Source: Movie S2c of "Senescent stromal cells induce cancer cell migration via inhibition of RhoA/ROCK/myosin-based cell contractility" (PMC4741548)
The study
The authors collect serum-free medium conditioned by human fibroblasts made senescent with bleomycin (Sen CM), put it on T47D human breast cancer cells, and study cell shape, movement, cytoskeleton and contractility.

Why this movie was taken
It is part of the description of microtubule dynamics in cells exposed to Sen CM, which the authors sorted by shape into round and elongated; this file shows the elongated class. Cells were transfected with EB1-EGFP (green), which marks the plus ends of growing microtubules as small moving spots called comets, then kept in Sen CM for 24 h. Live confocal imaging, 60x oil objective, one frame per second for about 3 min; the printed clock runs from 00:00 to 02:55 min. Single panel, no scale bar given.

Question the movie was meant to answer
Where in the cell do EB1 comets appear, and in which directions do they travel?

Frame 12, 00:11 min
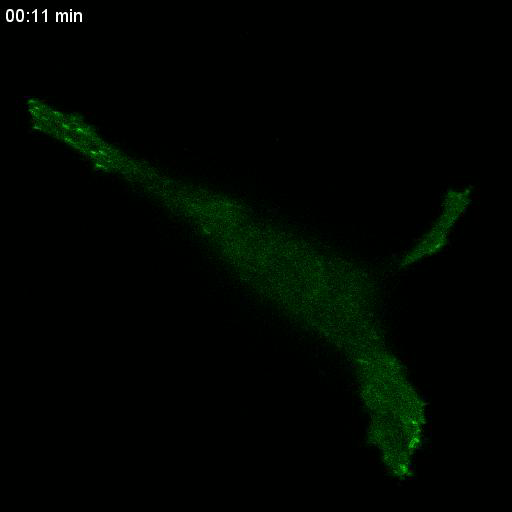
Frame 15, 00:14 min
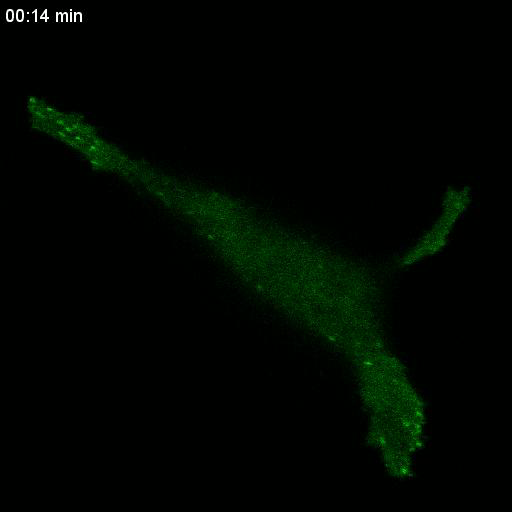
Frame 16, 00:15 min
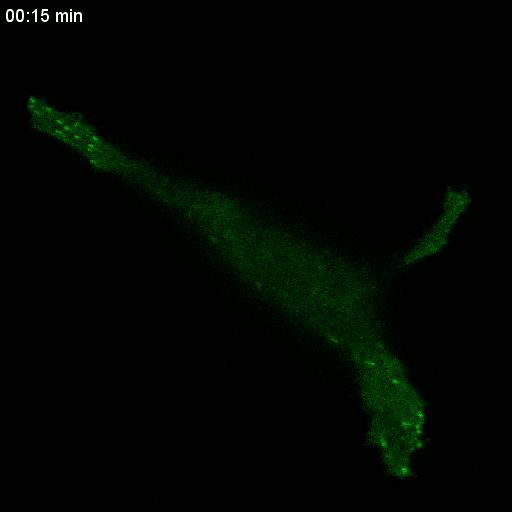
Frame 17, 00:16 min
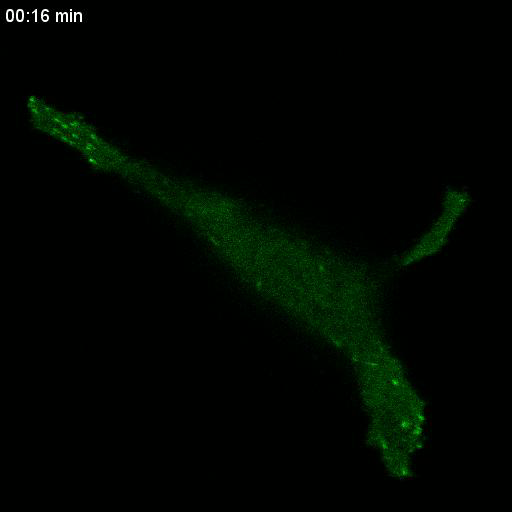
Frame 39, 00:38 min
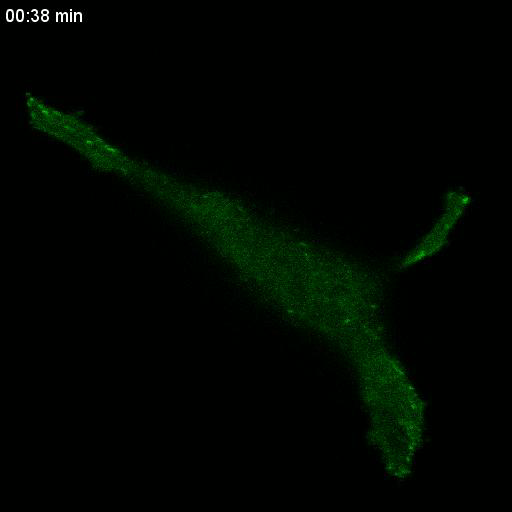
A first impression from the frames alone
Microtubules repeatedly regrow along one fixed transverse lane in the same direction. Seen: crosswise comets start at almost the same point on the opposite flank and follow nearly the same line inward around frames 12-17, 58-67 and 76-87, with the last two runs nearing the facing flank. At frame 81 at least two comets lie in line on this lane. Neighbouring lanes carry similar growth at frames 1-7 and on the body side of the neck at frames 90-97 and 161-176; these last two runs have nearly the same start and course although about 70 s apart. The notes report recurrence, but overlap of the paths to this degree suggests something lasting. Inference: the lane could be a stable transverse microtubule or bundle rescued or used as a guide, an anchored minus-end site at the flank, or an actin arc steering growth across the neck. A transverse set in a spindle-shaped cell is not expected from guidance by the long axis alone, and might act as a brace where the process joins the body. Path overlap was judged by eye from contact sheets.

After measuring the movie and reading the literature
Microtubules regrow along one neck path, unexceptionally
In one spindle-shaped breast cancer cell, growing microtubule tips crossed the base of an arm three times in 80 seconds along nearly the same oblique line, but this reuse is not clearly greater than the crowded local layout gives and its cause was not imaged.

Two limits come first. The lattice under the comets was never imaged, so no mechanism can be shown. And the strictest available test did not favour a special lane: when tracks are jittered sideways by only 3 or 5 px, which keeps the local layout, path reuse in this cell is not above chance (59 segments against 54 and 48; P 0.20 and 0.08). Under a strict 2 px rule the four traced runs have 0, 1, 1 and 2 partners, while 24 of 206 interior segments have two or more.

What is seen is nevertheless real. EB1 marks growing microtubule ends. At the neck of the broad process comets run from the left flank inward at frames 9-22, 44-67 and 74-88: three passes, all in the same direction. The middle pass slows and fades before resuming, so it may be one microtubule that paused. Mean separations are 1.1-1.3 px, about 0.12-0.16 um by an inferred scale. Random displacement gives such overlap about 1% of the time within +/-10 px and 5% within +/-5 px, and these figures are optimistic because the lane was chosen by eye. Drift is below 1 px and no frames repeat.

The first reader's description needs softening. The lane is oblique, not transverse. The paths agree near the base and fan by nearly 4 px at the far flank. No pass was traced after frame 88. The two comets at frame 81 are not on one course.

The other elongated cell has a neck path crossed four times in the same direction, with a spread of 2.5 px. Reuse across that cell exceeds the null at +/-5 and +/-8 px but not at +/-3 px. The round cell shows no significant excess in its interior. Two elongated cells and one round cell cannot support a statement about cell shape or about senescent medium, and no untreated EB1 movie is listed.

A short-lived microtubule substrate, either a repeatedly rescued microtubule or a few parallel ones, is my preferred reading at about 55%. Neck geometry and crowding is at about 35%. Fanning from a common base fits rescue; the fast shrinkage needed before the last pass, and a faint second spot, do not fit a single microtubule. Bracing has no support.

The source paper shows this cell as a 10 s cumulative image with one crosswise neck streak and no comment; reuse is not reported in what was read. Guided growth along existing microtubules was already inferred in elongating muscle cells, and rescue along the lattice is established in vitro. What remains is a small, timed example of known behaviour.

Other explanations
1. Geometry or crowding: independent microtubules channelled through a dense neck, about 0.35 (raised after). For: tight-jitter nulls not exceeded in this cell; lane not exceptional; post hoc choice. Against: lane P 0.046 at +/-5 px, a second neck path in s006, and the lane crosses the neck axis.
2. Actin arc or cortex guidance: about 0.07. Such guidance is known in axons. Untested; no actin channel. Fanning at the far end counts mildly against it.
3. Focal plane cutting a sloping surface: about 0.02. Comets move up to 36 px at normal speed and others cross the same place at other angles, but there is no z stack.
4. Tracking or compression artefact: about 0.01. Comets are visible in raw frames.
Anchored minus ends or nucleation at the flank is a sub-case of the best explanation, untested. A mechanical brace is untested and has no support here.

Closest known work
Nearest, PMC4423121 (passages opened): EB3 tracking in elongating muscle cells; guided growth 'probably along existing microtubules'. Same: ordered comet growth in an elongated cell. Differs: longitudinal arrays and population angles. Left as new: only a timed example, 3 passes on one oblique neck path in one cell and 4 in another.
PMC7280784 (passages opened): CLASP promotes regrowth and rescue along the lattice in vitro. Same: candidate mechanism. Differs: purified system.
PMC8284659 (passages opened): Eb1-spectraplakin-actin guidance into parallel bundles in axons. Differs: neurons, actin guide.
PMC3260198 (abstract; opened in a check but the search words matched nothing): GTP-analogue islands promote rescue in vitro.
PMC13229199 and PMC7611741 (search abstracts only, not opened): lattice repair and rescue.

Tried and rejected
Wide jitter (+/-10 px lateral, +/-5 px along) made cell-wide reuse look strong: main 115 segments against null 80, interior 56 against 38; s006 44 against 18, interior 32 against 17; round cell 37 against 21, interior 20 against 12. Tight jitter removed most of this in the main cell, left s006 above the null at +/-5 and +/-8 px but not at +/-3 px, and left the round cell non-significant throughout (20 against 17, 15, 12; P 0.35, 0.22, 0.08), so the claim of general path sharing was dropped. The tracker did not report D separately, so the lane runs were traced with guided windows and put back in for a check. The first pair-separation histogram mixed in edges and thin processes. A permanent lane, two comets in line at frame 81, and artefact explanations were rejected. Searches for repeated comets on one path in an elongated cancer cell found none.

